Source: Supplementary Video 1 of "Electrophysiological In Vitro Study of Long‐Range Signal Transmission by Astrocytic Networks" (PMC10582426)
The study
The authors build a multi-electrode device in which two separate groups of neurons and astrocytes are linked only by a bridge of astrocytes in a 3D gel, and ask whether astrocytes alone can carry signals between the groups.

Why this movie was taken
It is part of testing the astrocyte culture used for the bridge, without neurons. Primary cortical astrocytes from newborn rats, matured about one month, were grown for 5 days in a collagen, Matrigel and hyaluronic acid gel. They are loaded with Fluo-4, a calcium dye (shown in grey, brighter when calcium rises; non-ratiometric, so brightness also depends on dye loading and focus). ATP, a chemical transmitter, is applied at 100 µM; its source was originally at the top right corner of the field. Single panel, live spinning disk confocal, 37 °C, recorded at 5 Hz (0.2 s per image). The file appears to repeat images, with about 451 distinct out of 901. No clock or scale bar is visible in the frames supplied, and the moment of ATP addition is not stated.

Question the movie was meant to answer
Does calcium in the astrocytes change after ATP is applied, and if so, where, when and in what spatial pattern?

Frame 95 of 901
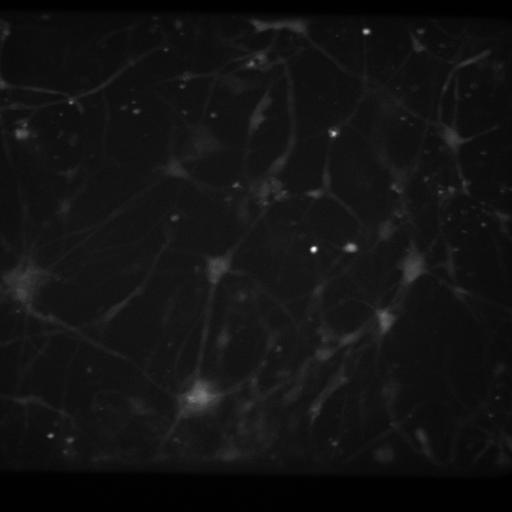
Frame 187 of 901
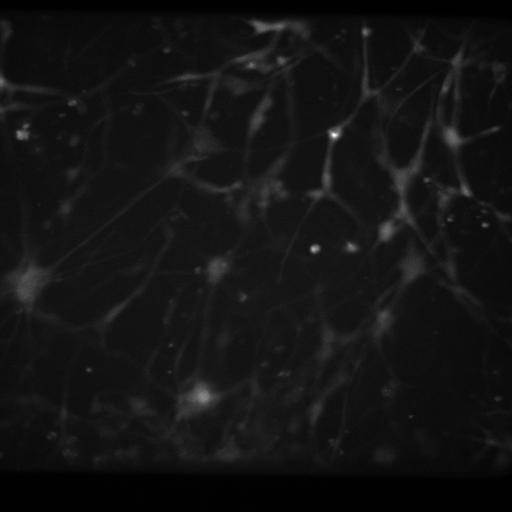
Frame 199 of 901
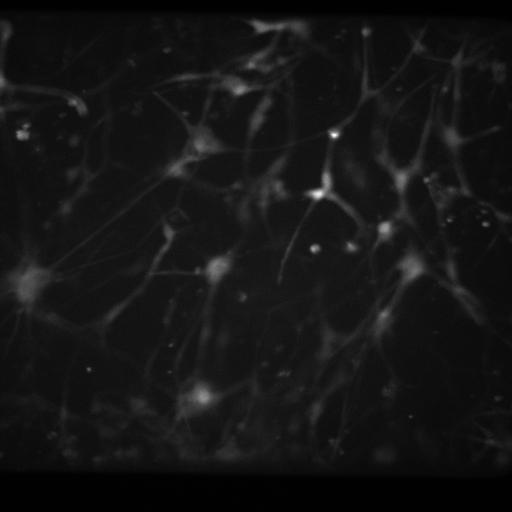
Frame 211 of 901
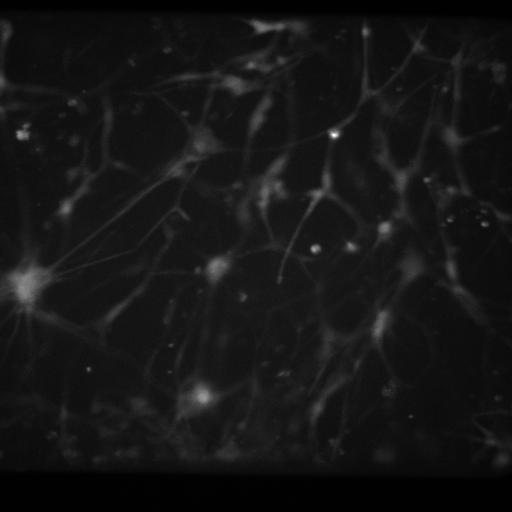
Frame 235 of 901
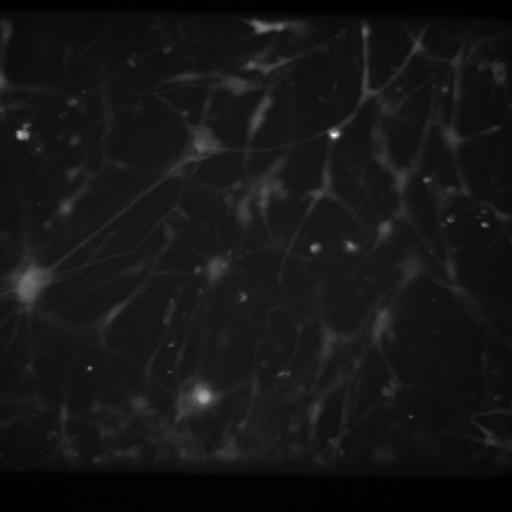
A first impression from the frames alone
Calcium runs up this process before ATP and late in the movie, but appears to run down it during the ATP wave. Seen: in frames 52-78 the lower part lights first and the signal moves along the process. Near frame 875 the lower segment again lights first and the rise climbs to the rounded body. In the ATP wave, the rounded body and upper part are bright at frame 199, and the lower part becomes relatively brighter by 206-211. Inference: the lower end could be a preferred spontaneous initiation site that survives the wave, while ATP starts release at the other end. Direction would then help separate spontaneous from ATP-driven events within one cell. Established: calcium waves can start at sites with a high density of receptors or release channels.

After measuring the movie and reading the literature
One astrocyte branch carries calcium waves both ways
In one 3D astrocyte culture, a slender branch carried calcium upward in two clear events (one fading part-way) and downward in the ATP response, and a second branch partly did the same, so direction may depend on which end a wave enters.

What is missing comes first. There is one field, no blocker, no ATP from another corner and no volume image, so the cause of the reversal is untested.

The observation holds in three of three clear events of one slender branch. Before the ATP wave the front climbs from the lower junction at frame 52 to about two thirds of the way at 76 and fades before the rounded body. In the ATP wave the body rises first at 194 and the junction last at 208. Late in the movie the junction rises at 859 and the body at 876 (kymographs a check, onsets). Direction is the same at three thresholds, drift within events is at most 0.15 px, and no process sample is saturated. A fourth, dim event near 504 is upward in its lower half only, and slow recovery biases quiet windows the same way, so I do not count it.

The first reader's idea was that the lower end is a preferred spontaneous start. For event 1 this is not what the pixels show. A crossing process was already bright at frame 49, and the junction and branch followed at 52-55. Where that crossing process was first triggered cannot be told, nor whether it is another cell. For the late event the evidence is open: the lower arm jumps at 859, and a strand left of the junction is slightly up two images earlier, close to noise. In the ATP wave, structures toward the upper right had already risen, so entry at the body end is expected. The simplest reading is a branch that conducts both ways, with direction following the entry end.

A second, long process gives partial support. It ran toward the large left cell in the ATP wave over its upper part, and away from it at 338-388 after that cell flared. But its lower third rose from the left cell even in the ATP wave, so two fronts seem to meet, and its return run was about four times slower. A third, hooked process had no clear ATP direction. Reversal is therefore seen in two of three processes tested, one only in part. Because the 338-388 run followed the ATP wave and opposed it, direction is not a safe label for spontaneous events.

The paper reports network spread in several directions, some against the ATP gradient, and Figure 4A plots four cell bodies over ten seconds. It does not trace this branch. The nearest opened paper describes calcium running into and then out of mouse astrocyte somata. What is left as new is opposite runs in one traced branch in separate events, a new case of a known kind. Video 2 cannot repeat it.

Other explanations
1. Preferred spontaneous start site at the lower end that survives the wave (first reader). For: both clear upward events, and the weak one, use the lower arm; no firm upstream signal in the late event. Against: in event 1 a crossing process lit first, and the late event has a faint earlier signal left of the junction. Not tested: a focal volume below the plane. About 0.15.
2. Direction separates spontaneous from ATP-driven events. Against: no wash is described in the passages read, so late events may be ATP-related, and in the long process the 338-388 event, after the ATP wave, runs against it. The moment of ATP addition is not given, so even event 1 is only 'before the ATP wave'. About 0.1.
3. Overlap of two cells or focus change. Against: order is continuous along the path in the ATP and late events and in-event drift is at most 0.15 px. For: a horizontal process crosses near s about 72, and focus differs between events. About 0.08.
4. Diffusing ATP sweeps the process with no conduction. Fits the downward order and the falling amplitude; does not fit the upward events. About 0.3 for the ATP event alone, compatible with the best explanation for the others.

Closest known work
Nearest: PMC11649242 (eLife 2024, opened): in mouse astrocytes calcium runs from arbor to soma, then outward once the soma fires, so direction along the arbor switches. Same: both directions in astrocyte arbors. Differs: in vivo, sensory stimulus, grouped data, switch set by soma threshold. Left as new: one traced process in 3D culture with opposite runs in separate events.
PMC10582426 (source, opened): network spread against the ATP gradient; not one process reversing.
PMC11089000 (opened): average propagation from processes to soma, with exceptions; no reversal by stimulus.
PMC5640625 (opened): rat cortical astrocyte culture, gap junctions near and ATP far; the passages read do not address direction within a process.
PMC3706728 (opened): nucleation model of spontaneous intercellular waves.
PMC3342170, PMC8706707, PMC8806189: passages opened, no single-process reversal. PMC8239356: no match for the words searched. Older non-open papers were not readable, so absence in print is not claimed.

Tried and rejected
Drift, saturation and threshold choice as causes. Duplicates or splices: one jump at 469/471, outside the three clear events. Event 505 as a full upward run: dropped, null windows also slope upward. Hooked process as a reversal: dropped, ATP direction rho -0.44, slope -0.029. Equal speed in both directions as a general argument: dropped, it holds for one pair of events only. 'Nothing upstream in the late event': withdrawn, a weak 0.10-0.11 rise left of the junction precedes the arm. Video 2 as a repeat: unsuitable. A field-wide event list was used to look for other cases.

